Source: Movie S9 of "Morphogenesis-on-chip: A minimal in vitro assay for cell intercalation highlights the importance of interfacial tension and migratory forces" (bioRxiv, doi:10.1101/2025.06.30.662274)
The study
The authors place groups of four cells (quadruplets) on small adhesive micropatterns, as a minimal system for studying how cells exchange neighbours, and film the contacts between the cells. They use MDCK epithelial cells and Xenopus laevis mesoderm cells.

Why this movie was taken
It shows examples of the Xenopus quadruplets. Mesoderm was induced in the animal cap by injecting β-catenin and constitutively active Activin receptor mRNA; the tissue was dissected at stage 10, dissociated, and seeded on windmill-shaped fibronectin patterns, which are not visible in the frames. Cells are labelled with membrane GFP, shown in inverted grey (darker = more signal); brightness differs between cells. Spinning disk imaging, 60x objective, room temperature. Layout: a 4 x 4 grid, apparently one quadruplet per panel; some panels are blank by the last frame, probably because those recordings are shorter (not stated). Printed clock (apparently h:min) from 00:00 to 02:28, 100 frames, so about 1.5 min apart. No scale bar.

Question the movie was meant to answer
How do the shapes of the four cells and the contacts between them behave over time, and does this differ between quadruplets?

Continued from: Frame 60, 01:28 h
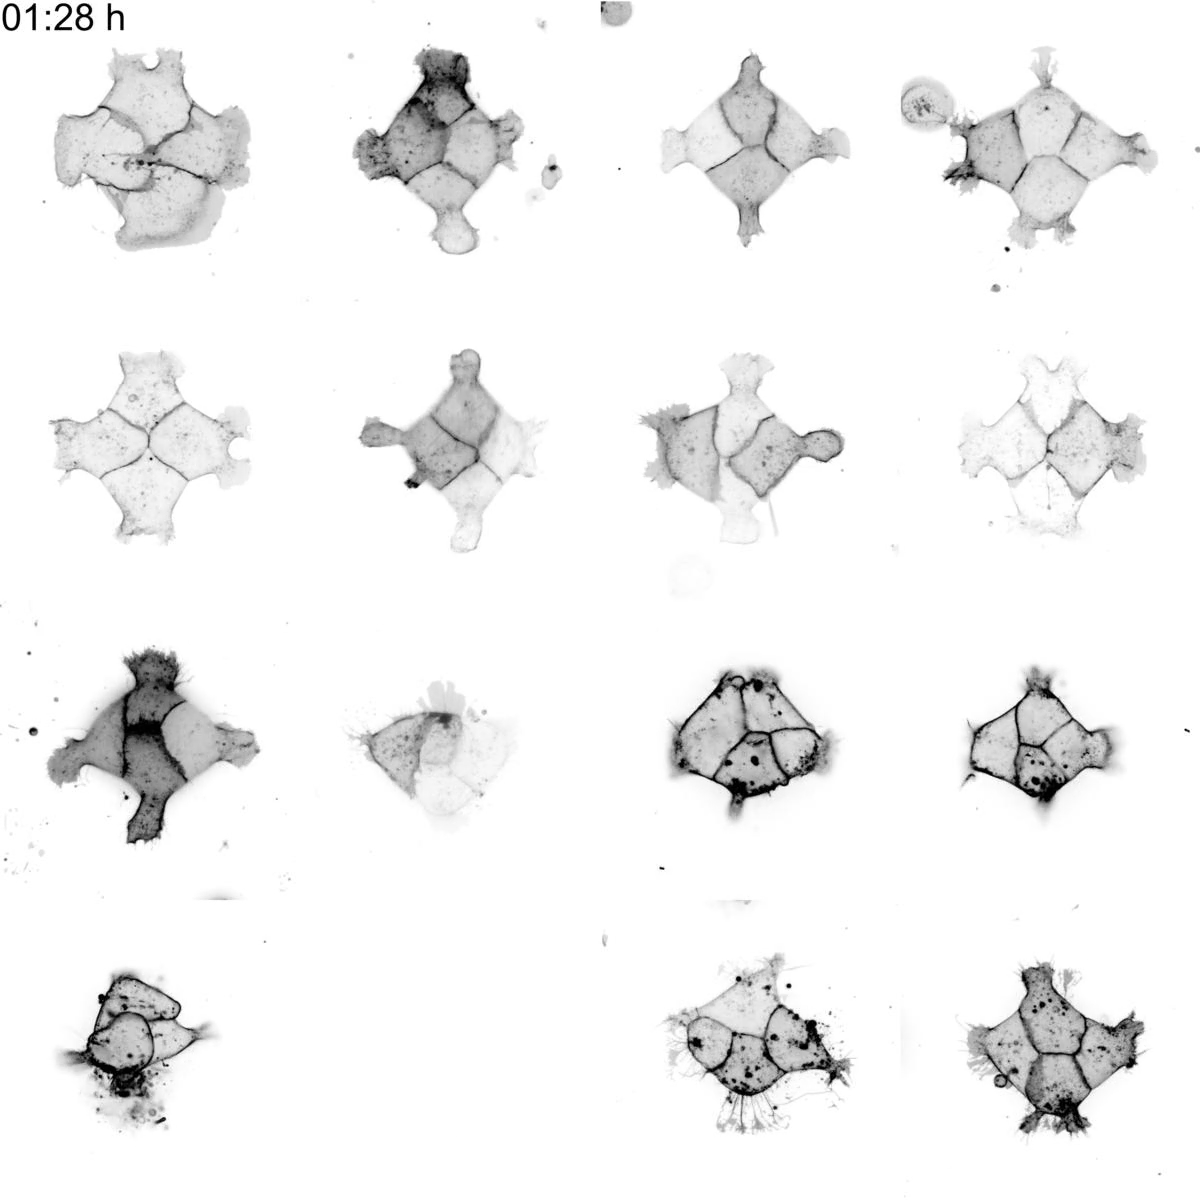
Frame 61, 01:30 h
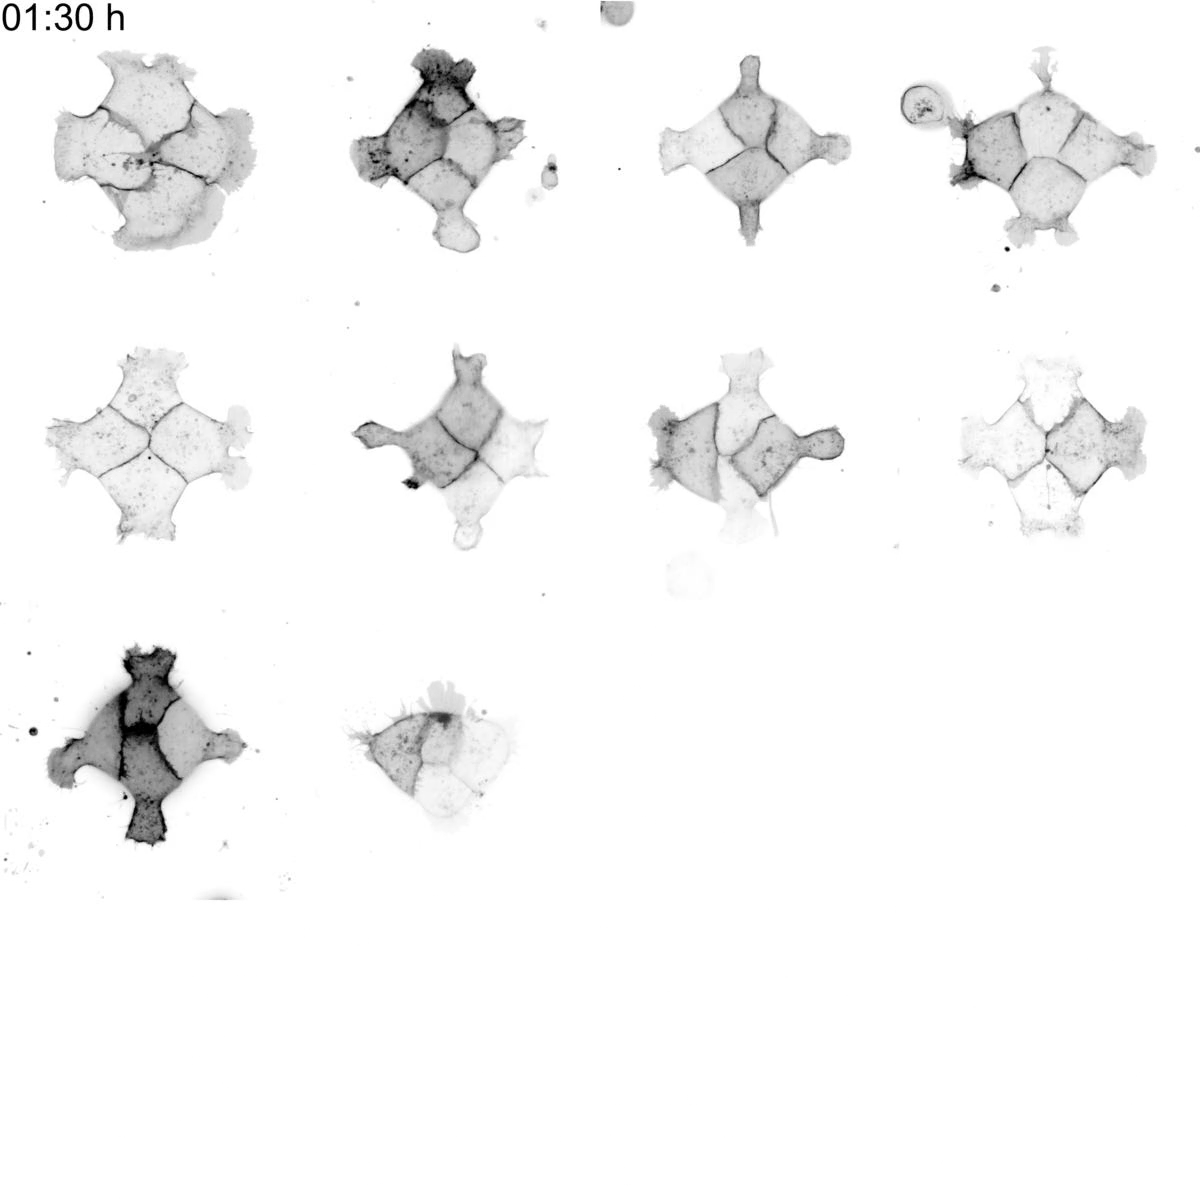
Five recordings end together between 01:28 and 01:30, so the missing quadruplets are not cells that died or detached at this step. Their last views are still informative: the bottom row's third and last quadruplets and the third row's third end with the upper–lower junctions they had at the start, so those contacts can persist for about 90 minutes. The third row's last also ends with upper and lower cells joined, but that contact opened from near a point early on and briefly closed around 00:40. Exchange after filming stopped cannot be excluded.

In the ten remaining quadruplets, the cells keep the same neighbours, while arm tips remodel within one frame interval. In the second row's second quadruplet, the upper cell's rounded lobe becomes a forked, ruffled tip and the left cell's lobe tapers, while the lower cell keeps its smooth lobe. A local switch from bleb-like to actin-driven protrusion probably explains this, with each cell acting independently. The central left–right contact stays short, so this rapid switching does not immediately change the pairing.

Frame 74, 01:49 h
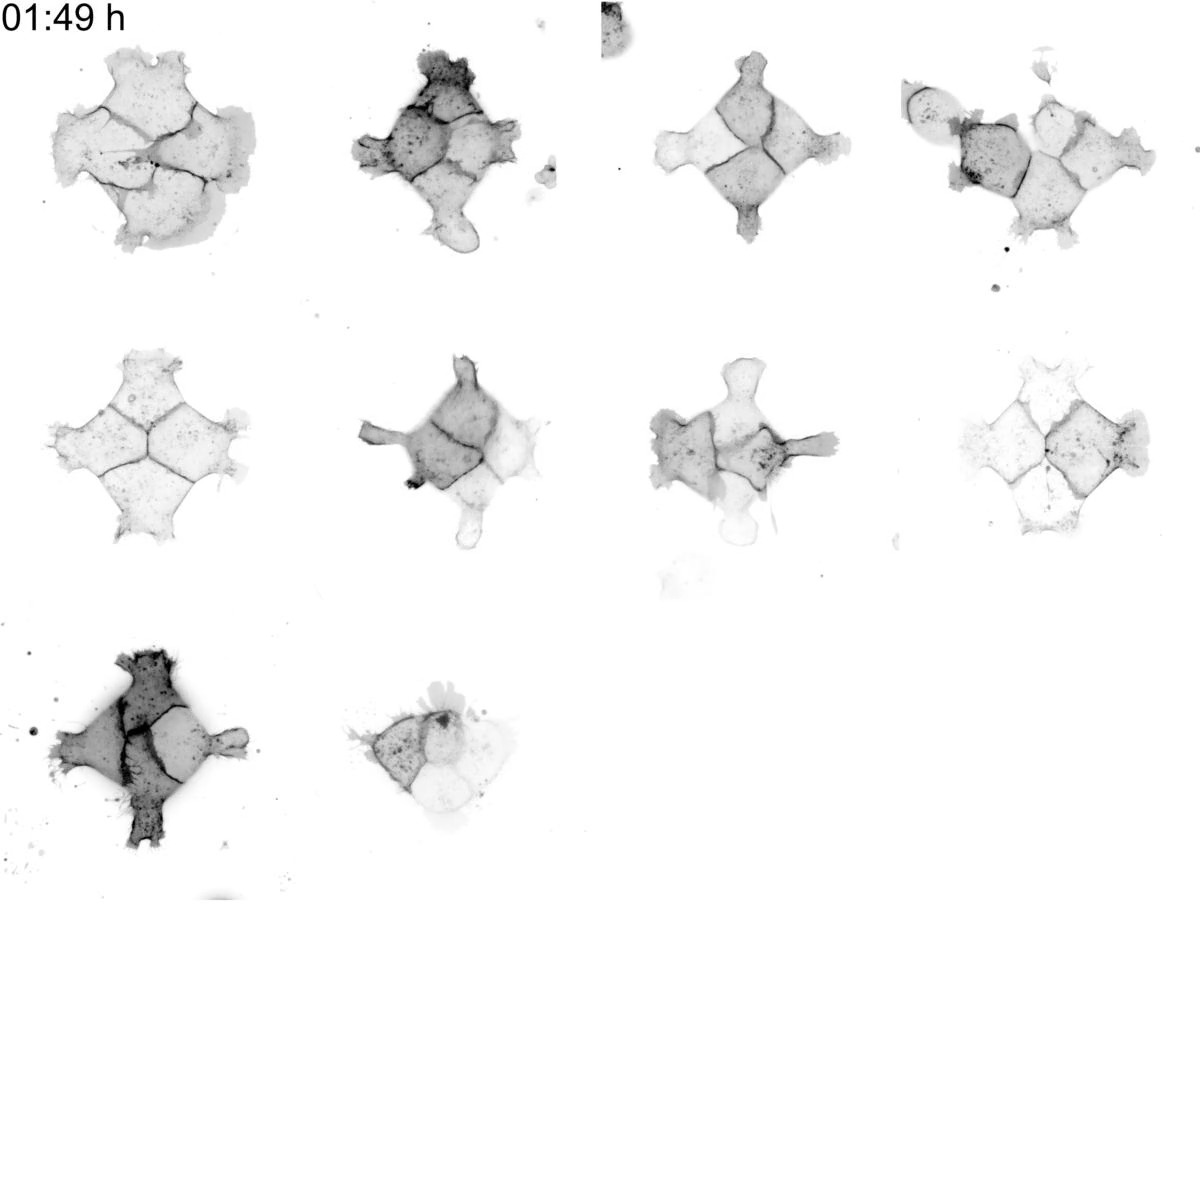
The second row's third quadruplet now exchanges neighbours. Its upper–lower junction has been very short for over half an hour; at about 01:45 the upper and lower cells part and the right cell advances to the left one, as its arm thins and its outer side contracts. By 01:49 left and right share a clear junction with a vertex at each end, though their membranes partly overlap beside it. The right cell probably loses outward anchorage, so tension within the group can draw it inward.

Elsewhere pairing is unchanged. The second row's first lengthens its left–right junction modestly, so junction length fluctuates without reaching a vertex. In the third row's first, the upper–lower junction shortens somewhat and its dense membrane label thins.

In the top row's fourth, lost anchorage instead opens a gap. The upper cell's arm tip is stranded by about 01:37; within minutes the cell rounds and shrinks, and by 01:39 it has parted from the left cell while still touching the right. An outside cell already touches the left cell's arm and may add pull, but the detached arm comes first. The upper cell begins to spread a new arm by 01:49.

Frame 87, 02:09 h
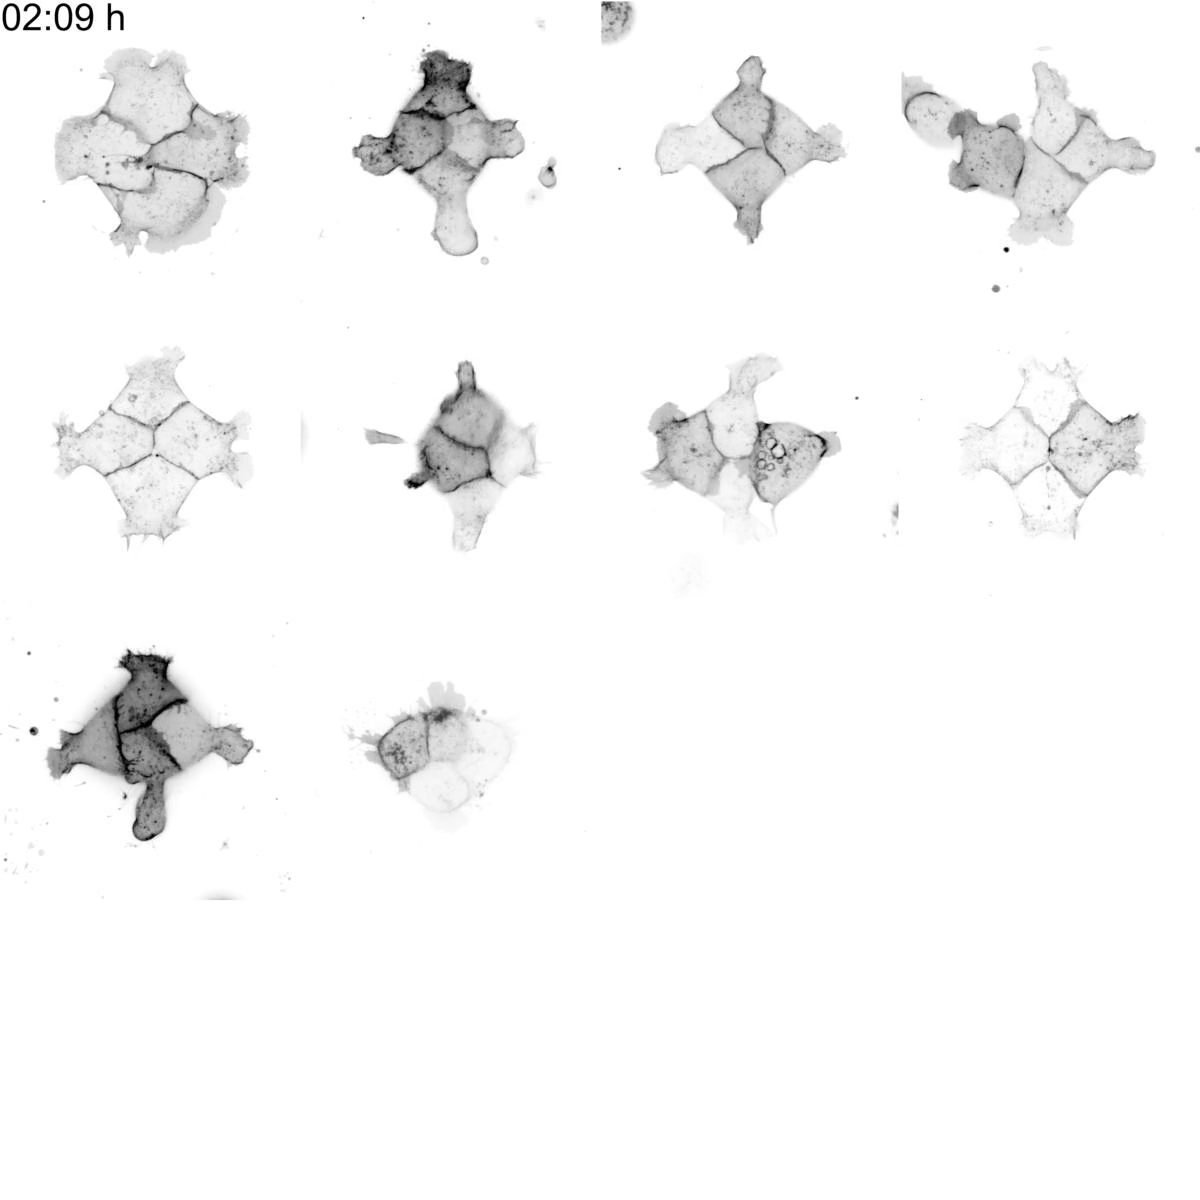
The exchange in the second row's third quadruplet reverses. Left and right share a sharp junction until about 01:55, meet at a point by 01:57 and separate at 01:58 as the upper and lower cells reach each other between them; the restored upper–lower junction is broad by 02:09. The new contact therefore lasted about twelve minutes, so an exchange in these cells need not be final. The right cell shortens its arm and its body broadens; membrane-lined rings appear inside it from about 02:00, while that arm is still attached. They are probably vacuoles or internalised membrane, perhaps a sign of stress.

Lost anchorage has different outcomes. In the second row's second, the left cell's arm thins and parts, leaving its tip stranded by about 02:06, probably because substrate grip outlasted the contracting neck. The cell keeps its neighbours, and its very short left–right junction lengthens as it recoils. In the top row's fourth, the upper cell re-extends its arm by 02:00 and closes most of the gap beside the left cell.

In the third row's first, the upper–lower junction appears longer again while the lower arm becomes a smooth lobe, so junction length and arm activity again fluctuate without an exchange.

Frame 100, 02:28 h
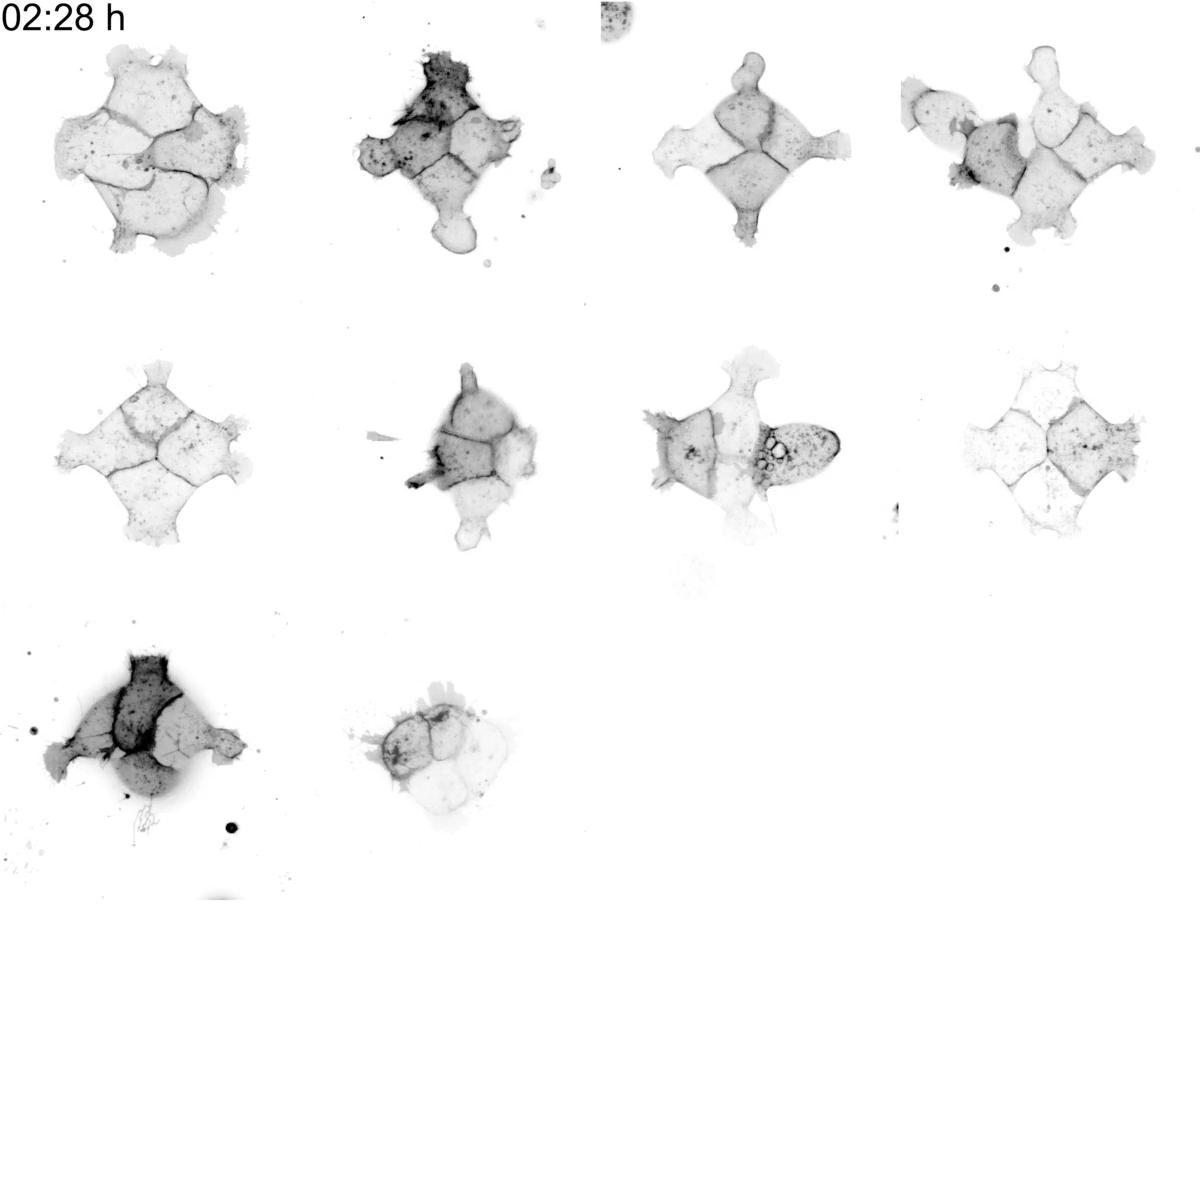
A whole-cell collapse leaves pairing intact. In the third row's first quadruplet, the lower arm pinches off its grip by 02:12, leaving retraction fibres, and the cell rounds up beneath its neighbours, giving out-of-focus haze. By 02:15 the whole group has recoiled, probably because contractile tension had balanced that anchorage. The left cell respreads from 02:18, and the upper cell elongates between left and right, still separating them.

In the top row's fourth, by contrast, a contact fails: small holes open between the upper and left cells from about 02:13 and merge into a cleft, while the left cell still holds the lower one. In the second row's second, the left–right junction lengthens further. The first of that row keeps a short left–right junction even as its upper cell draws in from its arm after 02:22. The third's right cell loses its arm and becomes a smooth, vacuolated oval still touching the group, consistent with lost substrate grip.

The earlier exchange in the top row's second is kept, with a sharp left–right junction, as is the upper–lower pairing gained in the third row's second. Mobile edges and variable contacts therefore coexist with occasional exchanges that can last about two hours.

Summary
Each quadruplet is held together by cell–cell adhesion, probably cadherin, while actomyosin tension and arms gripping fibronectin pull on its contacts. These forces are inferred, since membrane GFP shows only shape. Arms switch between ruffled, lamellipodium-like tips and smooth, bleb-like lobes within minutes. Central contacts usually change more slowly, but five of sixteen quadruplets exchange neighbours. The third row's second goes from left–right to upper–lower contact around 00:18–00:21, the bottom row's first from upper–lower to left–right by 00:25, the top row's second likewise by about 00:37, and the bottom row's second to upper–lower by about 00:51. The second row's third swaps at 01:45 and reverts by about 02:00. Two bottom-row quadruplets collapse between 01:13 and 01:28, through lost grip, damage or death. The third row's first loses its lower anchorage at 02:12, recoils and partly respreads, keeping its pairing.

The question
Behaviour clearly differs. Some quadruplets exchange and keep the new pairing to the end (top row's second, third row's second), one exchanges and reverses (second row's third), and two exchange before collapsing (bottom row's first and second). Others keep their junction throughout, as in the bottom row's third and last until about 01:28. Others fluctuate without swapping: the top row's third lengthens its upper–lower junction until about 00:57 and then shortens it, and the second row's first keeps a short left–right junction of varying length. The second row's last slowly lengthens its left–right junction. Exchanges pass through a four-way point or very short junction, and the visible transition takes minutes to tens of minutes. Membrane overlap makes the exact moment uncertain in the top row's second and bottom row's second. Forces and causes remain unmeasured.

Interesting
1. Arm tips alternate between ruffles and smooth lobes, even among touching cells. Each cell may sit near a threshold between actin-driven protrusion and blebbing; in zebrafish mesendoderm, membrane-to-cortex attachment influences which type forms (PMC2994655). I am confident of the shape change, less so of the mechanism. F-actin and myosin reporters, with Arp2/3 or ROCK inhibition, would test it.

2. Reaching a very short junction does not fix the outcome. The bottom row's first passes through a point within about ten minutes, the second row's third waits over half an hour before swapping and then reverts, and the second row's second nears a point repeatedly but returns to left–right. Balanced tension or adhesion may set the waiting time, which is a guess. Laser ablation of one arm or junction, with cadherin imaging, could separate these.

3. In the second row's third, the reversal coincides with the right cell shortening its arm and filling with membrane-lined rings from about 02:00. The arm had thinned by 01:46, so weakened grip precedes the rings, but it was not fully lost when they appeared. Whether lost tension or stress causes them is unknown. Extracellular dye uptake, a death marker and local detachment would test it.

